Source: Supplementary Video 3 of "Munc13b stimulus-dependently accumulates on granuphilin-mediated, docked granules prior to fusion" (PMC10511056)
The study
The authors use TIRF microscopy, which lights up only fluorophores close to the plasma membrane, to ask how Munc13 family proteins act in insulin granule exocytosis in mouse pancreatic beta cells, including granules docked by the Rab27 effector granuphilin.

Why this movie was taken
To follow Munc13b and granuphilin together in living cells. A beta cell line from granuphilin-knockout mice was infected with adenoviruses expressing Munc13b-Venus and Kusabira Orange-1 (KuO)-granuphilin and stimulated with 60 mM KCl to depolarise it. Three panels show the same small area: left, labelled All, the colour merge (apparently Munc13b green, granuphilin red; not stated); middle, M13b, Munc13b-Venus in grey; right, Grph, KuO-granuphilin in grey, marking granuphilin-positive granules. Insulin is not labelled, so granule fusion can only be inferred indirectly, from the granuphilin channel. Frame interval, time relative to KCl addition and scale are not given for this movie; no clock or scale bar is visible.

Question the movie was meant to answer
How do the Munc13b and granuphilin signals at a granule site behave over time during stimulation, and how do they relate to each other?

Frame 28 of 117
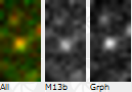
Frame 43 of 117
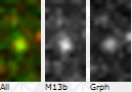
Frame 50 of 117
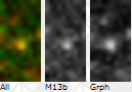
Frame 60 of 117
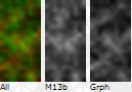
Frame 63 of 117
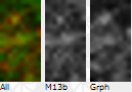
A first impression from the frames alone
Munc13b builds up and peaks on an already docked granuphilin granule, then declines before the granule is lost. Seen: Munc13b flickers at a modest level, steps up after about frame 35, peaks at frames 40 to 44, and is smaller and dimmer by frames 50 to 54. The granuphilin spot collapses between frames 57 and 60. Granuphilin does not rise in step, so simple movement deeper into the evanescent field does not explain the build-up. Established: Munc13 proteins help open syntaxin for SNARE assembly, and granuphilin favours a fusion-reluctant docked state. Inference: Munc13b may act in a limited priming step that finishes before membrane merger, rather than accumulating until fusion. This is one event without an insulin label.

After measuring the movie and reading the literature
Munc13b peaks, then fades, before granule loss
On one docked insulin granule the priming protein Munc13b rises about 1.7-fold, peaks and falls back to about its starting level before the granule's granuphilin spot is lost; the source paper already reports this sequence with its timing.

Insulin granules held at the membrane by granuphilin are reluctant to fuse, and Munc13 proteins are thought to help open syntaxin so they can (established). The first reader saw Munc13b rise on such a granule, peak and fade before the granuphilin spot vanished.

What cannot be tested comes first. This is one event without an insulin label; there is no unstimulated movie and there are too few non-fusing granules for a rate.

The observation holds, in 1 of 1 event. Munc13b stays at 54-69 units through frame 34, reaches 106 at frames 40-44 and is 59 at frames 50-54; shuffled traces match the peak in 0.02% of cases. The result is stable across five apertures. Granuphilin does not rise (1.00x) and spot width and position barely change, so axial movement, focus and drift do not explain the build-up. The fall is less clean: granuphilin is itself 12-15% lower by frames 50-57, and Munc13b flickers up at frame 57. Both labels are then lost around frames 59-60 while the surround brightens, which fits spreading into the membrane. The almost complete loss of granuphilin is greater than the average partial loss reported earlier for fused granules, so undocking is not excluded.

In the other movies, Video 2 repeats the rise and fall before an insulin-verified fusion; Video 1 fuses without it, as the authors present it. Of three granules that are not lost, none shows a transient this large, but two show smaller nominal ones (p=0.009 and 0.025). The test reliably finds injected transients of 35 units or more, not 20. Small fluctuations therefore occur without loss.

The paper already reports the finding. It counts 22 of 25 granuphilin-loss events, with the Munc13b peak 2.20±0.37 s before loss, and 23 of 58 insulin-verified events at 2.84±0.35 s. Figs 3C and 6B plot the rise and the fall before fusion, and the Discussion raises the lag and suggests a later factor such as CAPS. At 103 ms per frame, the interval in the group's earlier paper (inferred here), this event's lag is about 1.75 s.

The interpretation is partly supported. Recruitment that peaks before loss is seen, and knockdown shows Munc13b is needed for granuphilin-positive fusion. That it is a priming step which 'finishes' is untested. In Fig. 6B granuphilin rises with Munc13b, unlike here. Only the measured return to about baseline is left, in two chosen events, so I score it low.

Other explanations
1. Spontaneous fluctuation unrelated to fusion (about 10%). For: smaller nominal transients on 2 of 3 granules not lost. Against: 0 of 3 reach this size; 22/25 in the paper.
2. Undocking or sudden removal instead of fusion (about 12%). For: granuphilin vanishes almost completely within about 5 frames, whereas the earlier paper found a partial mean loss on fused granules (11.0% at time zero, 45.1% and 53.6% at the next two times, printed as 0.5 and 1 min). Against: both labels spread into the ring.
3. Axial movement or focus. For the rise, under 5%: granuphilin and whole panel flat. For part of the fall, about 25%: granuphilin drops 12-15%, far less than Munc13b's fall. In Video 2 insulin rises 1.19x with Munc13b (p=0.018), and in Fig. 6B granuphilin steps up with it, so it is less well excluded there.
4. Bleaching (under 3%) and noise (under 1%): do not fit.

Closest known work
PMC10511056 (opened; source): same event, same conclusion, lag measured and discussed. Left as new: only a measured return to about baseline, in 1 event here and 1 in Video 2.
PMC4817151 (opened by keyword): nearest other paper; same cells and KuO-granuphilin, granuphilin declines at fusion and granule motility rises just before it; no Munc13 time course in the passages read.
PMC13452794 (opened by keyword): Munc18 and syntaxin cluster at insulin granule docking sites (abstract); Munc13 only as background in the passages seen.
PMC9988257 (not opened): Rab27 effectors by TIRF. PMC4798968, PMC9581527 (not opened): Munc13-2 in chromaffin granule priming.

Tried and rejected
Drift, focus, width change, saturation, repeated frames and bleaching as causes of the rise. Aperture choice. My first draft cited only the clean non-fusing granule; the other two show small nominal transients and are now reported. Matching Video 3 to Fig. 6B failed (about -1.75 s against -3.2 s). Eight searches showed no independent report, in the titles and openings returned, of Munc13 leaving a granule before fusion.

